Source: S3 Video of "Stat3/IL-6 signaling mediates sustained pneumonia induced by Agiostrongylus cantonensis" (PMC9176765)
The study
The authors infect mice and rats with third-stage larvae (L3) of the parasitic nematode Angiostrongylus cantonensis (AC), follow where the larvae go in the body, and examine the accompanying tissue damage and immune response.

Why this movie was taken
It accompanies the larva counts made alongside whole-organ fluorescence imaging. Mice (female C57BL/6, six weeks old) were given 100 to 300 L3 by oral gavage, the larvae having been pre-labelled with a green dye (Nuclear Green LCS1). Organs were removed at set times, cut up or homogenized, and searched under a stereomicroscope. This sample is lung, 8 hours post-infection. The view appears to be ordinary transmitted or reflected light in a single panel, not fluorescence; the paper assigns no meaning to the colours. A caption is burned in at the bottom. The logo at top right and the closing title card come from video-editing software and are not data. Frame interval, playback speed, magnification and scale are not given.

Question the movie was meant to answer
What can be seen in the lung sample at this time, are any larvae present, and if so do they move?

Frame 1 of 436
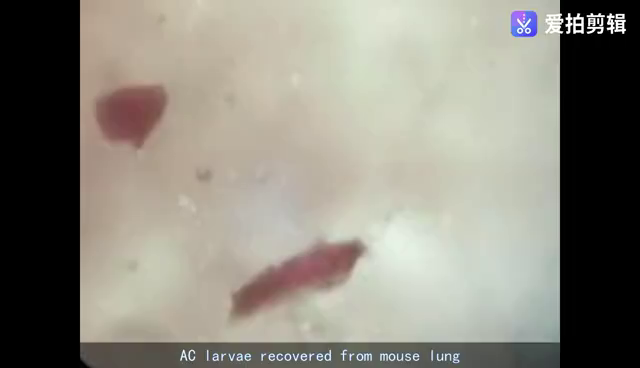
The system is a parasite passing through its host's blood circuit, sampled here from mouse lung 8 hours after the mouse swallowed third-stage Angiostrongylus cantonensis larvae. From other work, L3 bore through the gut wall, enter veins or lymphatics, and are carried through the right heart to the lungs, whose capillary bed receives nearly all the venous return and is narrower than a larva. Some larvae get past it into arterial blood and reach the brain, where they develop further. An L3 is a slender cylinder roughly half a millimetre long. Its longitudinal muscles contract against pressurised body fluid and a flexible cuticle, so a living larva bends, coils and thrashes, while a dead one usually lies still.

The lung has already been broken up, so the movie tests whether larvae reached it and can still move, not how they travel within intact tissue. Two ragged, opaque pieces, one blocky and one elongated, are probably lung fragments still holding blood, whose haemoglobin would darken them. The elongated piece is too broad and torn-edged for a nematode. The caption promises larvae, but I cannot identify a smooth, tapered body here, and one frame cannot show motility. A larva may be out of view, out of focus or hidden by tissue.

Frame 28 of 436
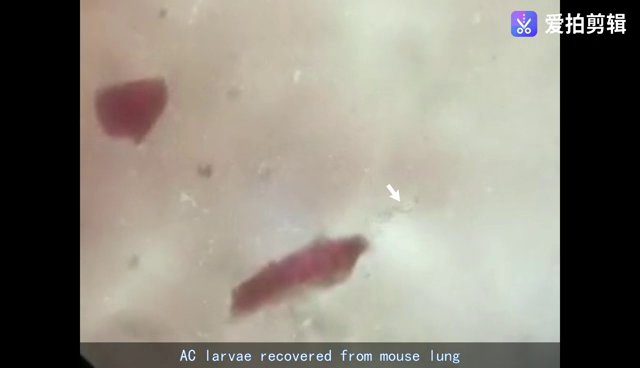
A larva appears to have reached the lung and come free of it: the authors' arrow now marks a thin, pale, curved thread in the fluid just beyond the tip of the elongated fragment. This fits a nematode better than lung tissue. An L3 has no haemoglobin and a clear cuticle, so without fluorescence it shows mainly as a faint refractile outline, while the fragments, probably blood-filled, stay dark. The thread is several times shorter than the elongated piece, which supports reading that piece as tissue.

The outline goes from a speck to a short mark to a bent thread, which could be a larva flexing its body. However, fine particles across the sample sharpen over the same interval, so refocusing could produce the same change, and motility remains unproven. The fragments themselves barely change. The larva was probably freed when the lung was broken up; its lying outside tissue cannot show whether it had been in a vessel or an airspace.

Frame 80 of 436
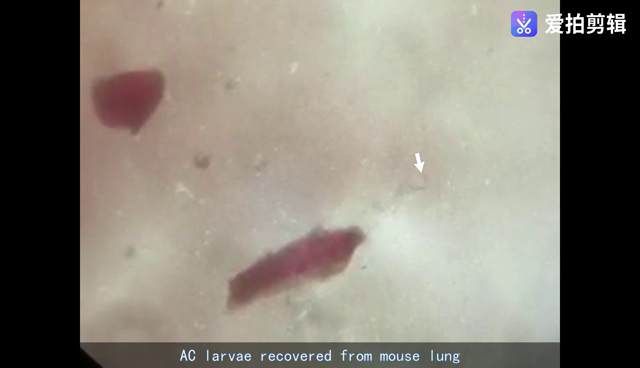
The larva is alive and beating: it forms a cup three times, at about frames 30, 49 and 68, and between them bends the other way, shrinks briefly to a small dark-ended mark, or folds into a hook. The lung fragments and nearby particles keep their shapes, so refocusing, which I left open earlier, cannot explain a change that repeats about every 17–20 frames. The probable driver is alternating contraction of dorsal and ventral longitudinal muscle against the pressurised body cavity. Some of the apparent shortening may be the body tilting out of the focal plane.

The larva also moves away from the elongated fragment's tip by about two-fifths of its body length, and the authors move their arrow to follow it. Fragments and debris share one small drift, which does not account for this. Weak swimming is the likeliest cause, though a local current remains possible. Working neuromuscular function shows that this larva survived both the journey to the lung and tissue disruption, but not that it was migrating actively there.

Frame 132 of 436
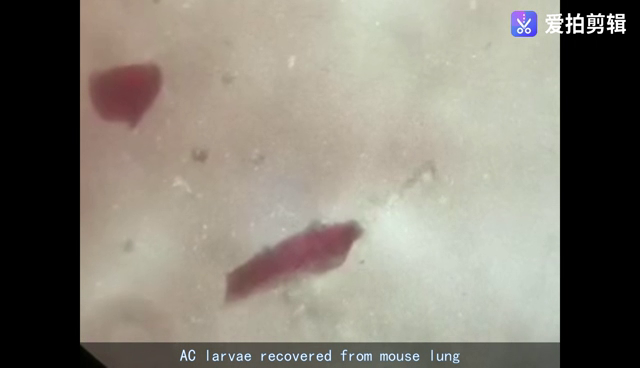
The larva keeps beating with a steady rhythm and swims slowly forward. It cups at about frames 86, 104 and 122, each time bending back the opposite way, so one full beat still takes about 18 frames. After the last cup an opposite bend appears at its outer end while the cup is still present further back, giving an open S, and the larva finishes as an inverted hook. The bend therefore starts at the end that leads away from the fragment. An S-curve means opposite sides are contracted at different points along the body, which supports dorsal–ventral alternation and is hard to get from a limp body rocked by fluid. Fast S-shaped movement is a recognised trait of A. cantonensis L3 [PMC3748073].

In these roughly three beats it gains about two-fifths of a body length. Specks close by stay put relative to the tissue, so a current is now less likely. Low drag on a thin body in fluid probably makes each stroke slip. A faint streak begins to show along the line it has travelled. The missing time scale prevents a rate in beats per second.

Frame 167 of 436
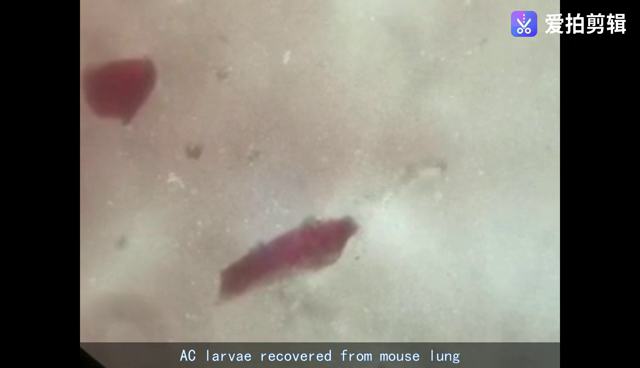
The larva is swimming with its outer end leading: each bend appears at the end facing away from the fragment and travels back along the body. The inverted hook gives way to a cup, an S, an arch, a rounder cup and then a flattened arch, two full beats about 18 frames apart. A bend wave running backward past the body pushes it forward, as in other undulating nematodes, so the leading end is probably the head. This needs contraction on one side to be matched by relaxation on the other, probably by motor neurons exciting muscle on one side while inhibiting the other.

Sustained beating also needs a continuing ATP supply. In other nematodes, infective larvae generally live on stored reserves until they resume feeding; whether this larva is still doing so is unknown.

Against the slowly drifting fragments and debris the larva gains about a quarter of its length, so its net travel per beat is small but steady. The streak behind it has lengthened along the path it took and cannot be its own body, which has moved clear.

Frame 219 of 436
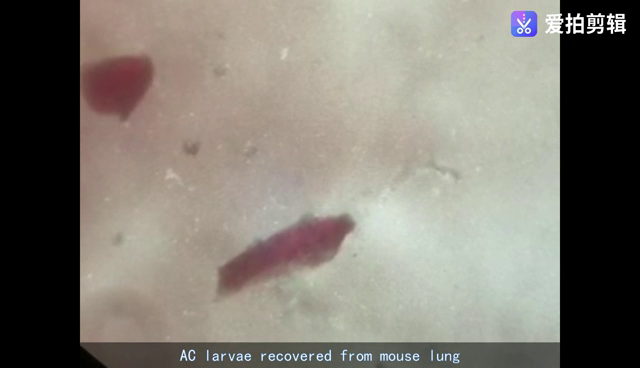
The larva is still swimming at the same rhythm, about 18 frames per beat, and the repeated S shapes are successive stages of one travelling wave. From the arch it forms a cup near frame 179, flattens with its tip turned down, cups again near 196, folds over, and forms a further cup near the leading end before stretching obliquely. Each bend starts at the leading end and runs backward, so contraction is staggered along the body. Stretch-sensitive motor neurons probably help to pass the bend on; in C. elegans, short-range stretch feedback is thought to do this [PMC4277086].

The larva gains a little over a third of a body length away from the elongated fragment, while tissue and debris share a slight drift the other way. Specks beside its route stay with the tissue, so self-propulsion explains the gain better than a current, unless those specks are stuck to the dish. Its heading has turned from rising to slightly descending, so its path is curved. No flagging of movement is evident. The streak trailing behind can make the body look longer than it is.

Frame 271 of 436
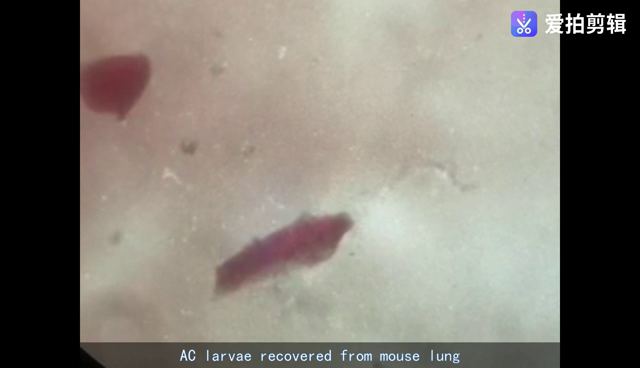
The larva swims on, with no change in rhythm and no loss of the wave. Its leading end curls down, sweeps outward into a drooping S, stretches obliquely and curls down again, in three beats about 18 frames apart, and it finishes extended. Bends still travel backward from the leading end. The rear of the body is harder to see because it overlaps the streak, which may be why the outer part seems to do most of the bending.

The larva advances by nearly half a body length, steadily through the interval and now on a descending course, while the fragments drift only slightly. The arched streak behind it has grown along the route it followed, in places that were clear before it arrived. It is therefore a trail rather than debris that was lying there beforehand. Settled material disturbed by the beating, or something the larva leaves behind, are possible sources; a residue of the video recording cannot be excluded.

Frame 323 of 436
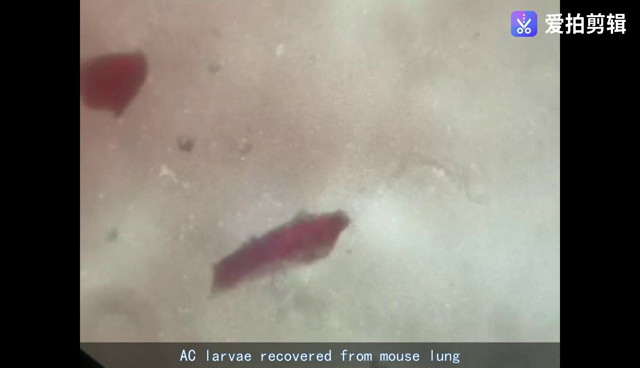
The larva is still beating late in the recording at about 18 frames per cycle, so its neuromuscular system works without obvious exhaustion. Its leading part alternates between a turned-down hook and an outward-swept S, three times over, ending in a drooping S with the tip pointing outward. Bends still begin at the leading end and run backward, as expected if motor neurons keep contraction staggered along the body.

The larva advances by about two-fifths of a body length on a descending course, much as in earlier intervals, while fragments and debris share a small drift the other way. This steady progress, with the rear following the leading end, argues against its being caught on anything. The trail behind it lengthens again to meet its rear. The larva looks fainter toward the end while the fragment edges stay sharp, perhaps because it has moved slightly out of the focal plane or because the background light there differs.

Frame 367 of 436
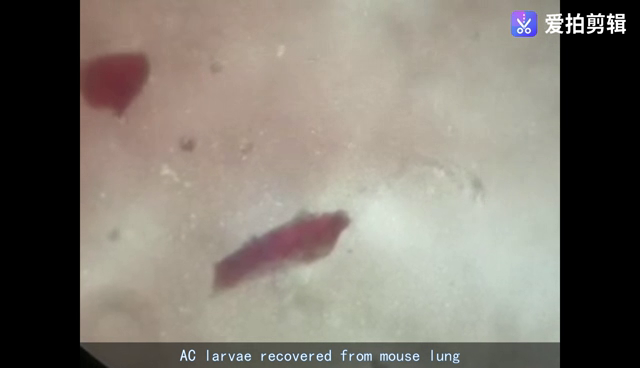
The larva completes one more beat, then stops advancing and draws into a compact posture. From the drooping S it curls into a turned-down hook, sweeps its tip outward to its farthest point, and stretches almost straight by about frame 345. From about frame 348 it gathers into a short, dark mark and stays so to the end, some 20 frames, slightly longer than one earlier beat. The mark still changes outline and looks forked at times, so the muscle is probably active rather than locked in contraction.

The larva has probably coiled, or swung partly toward the viewer, so that light crosses overlapping or end-on body. Coiling is normal for this stage: labelled larvae in the authors' companion film roll into rings and reopen. Its earlier compact moments lasted only a few frames within a beat, so this is a real break in the rhythm, but too brief to tell a turn or a pause from exhaustion. The trail behind it keeps its shape and no longer lengthens.

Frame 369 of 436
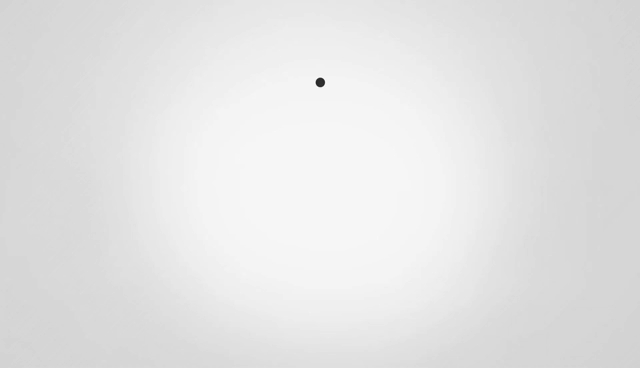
The biological record has ended: the plain field with a single dot belongs to the editing software's closing card, so the larva has neither died nor left the sample as far as this movie can show. It was last seen drawn up compactly at the end of the trail along its path, and whether it reopened is unknown.

Taken together, the movie shows one larva from the lung sample that beat at a steady rhythm, passed bends backward along its body and swam slowly away from the tissue fragment. Its muscle, and probably the nerves coordinating it, therefore still worked 8 hours after infection. That fits arrival by the bloodstream, known from other work, but a larva already freed from tissue cannot reveal its route, whether it was lodged in a capillary or passing through, or whether it could have gone on to the brain. One larva also says nothing about how many reached the lung or survived.

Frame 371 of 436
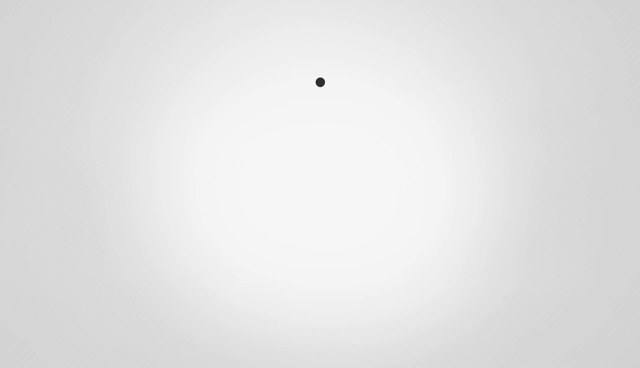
The larva and lung tissue are not on view in this interval, which still belongs to the software's closing card, so nothing further can be learned about the parasite's movement or survival. The conclusion from the last note stands: one larva from the lung sample was still flexing in the final stretch of the recording, and its compact last posture remains unresolved.

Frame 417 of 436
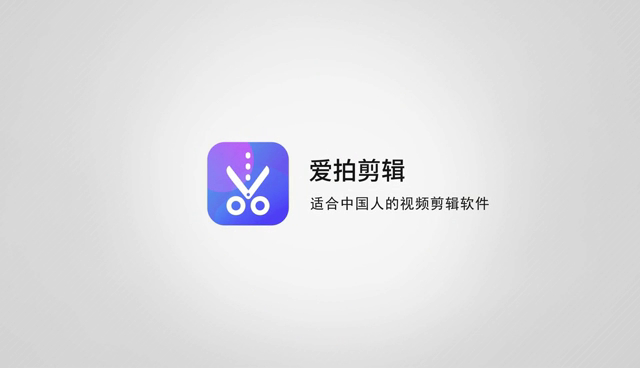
The larva and lung tissue stay out of view: this whole interval is the editing software's closing animation, which settles into its logo and name, so it adds nothing about the parasite. The biological answer therefore rests on the earlier recording, in which one larva from the lung sample was alive and swimming 8 hours after infection. Its rhythm broke only in the last frames, when it drew up and stopped advancing but still changed outline. Its final compact posture, its route into the lung and its ability to migrate onward remain unresolved.

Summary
*Angiostrongylus cantonensis* L3 are known from other work to cross the gut wall and reach the lungs in venous blood. Here, lung taken 8 hours after infection had been broken up, so the movie tests recovery and vitality rather than migration in intact tissue. Frame 1 shows probable blood-holding fragments but no identifiable larva. By frame 28 one thin larva lies free beyond the elongated fragment, and by frame 80 it is clearly beating while the tissue keeps its shape. From then to about frame 345 it beats steadily, about 18 frames per cycle. Bends start at the end leading away from the fragment and travel backward, as expected when longitudinal muscles on opposite sides contract in turn against pressurised body fluid, probably under coordinated motor-neuron control. It swims slowly along an arched path, leaving a faint trail, and gains about two body lengths by frame 323. From about frame 348 it draws into a compact posture and stops advancing, its final state unresolved. The closing card follows. Frame intervals are unknown, so beats per second and true speed cannot be given.

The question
The movie answers the question partly. It clearly shows at least one living, moving larva in the lung sample, alongside tissue fragments and debris. Frames 28–80 establish movement. Frames 80–345 show a regular travelling bend and steady progress while nearby specks stay with the tissue, which argues against drift, refocusing or a current. Its thin body and fast S-shaped beating fit A. cantonensis L3, for which such movement is described [PMC3748073, PMC6483183], but its identity rests on the caption and experiment, since no dye signal is shown. The movie cannot show how many larvae reached the lung, what fraction were alive, by which route they came, or whether they lay in vessels or airspaces.

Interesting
First, each beat carries the larva only about one-seventh of a body length, and its path keeps turning the same way. I am confident of the small, steady gain, less so of the cause. Slip in thin fluid would limit thrust, and unequal bending to the two sides, or a nearby surface, could curve the path. Track larvae in still fluid, viscous medium, gels and live lung slices.

Second, the arched streak behind the larva is absent ahead of it, grows as it advances and stays fixed to the sample. It reaches more than two body lengths, so it is neither the body nor a second larva, and a shed sheath is unlikely. Disturbed settled material or a larval secretion are guesses, and a residue of the recording is possible. Higher magnification, raw video and a surface-coat stain could distinguish these.

Third, the steady rhythm ends in a compact posture lasting about 20 frames, longer than one beat. A coil before a turn, a pause, tilting toward the viewer and early fatigue are all possible; confidence is low because the recording stops there. Longer, sharper filming at a known frame rate, with head and tail identified, would decide.

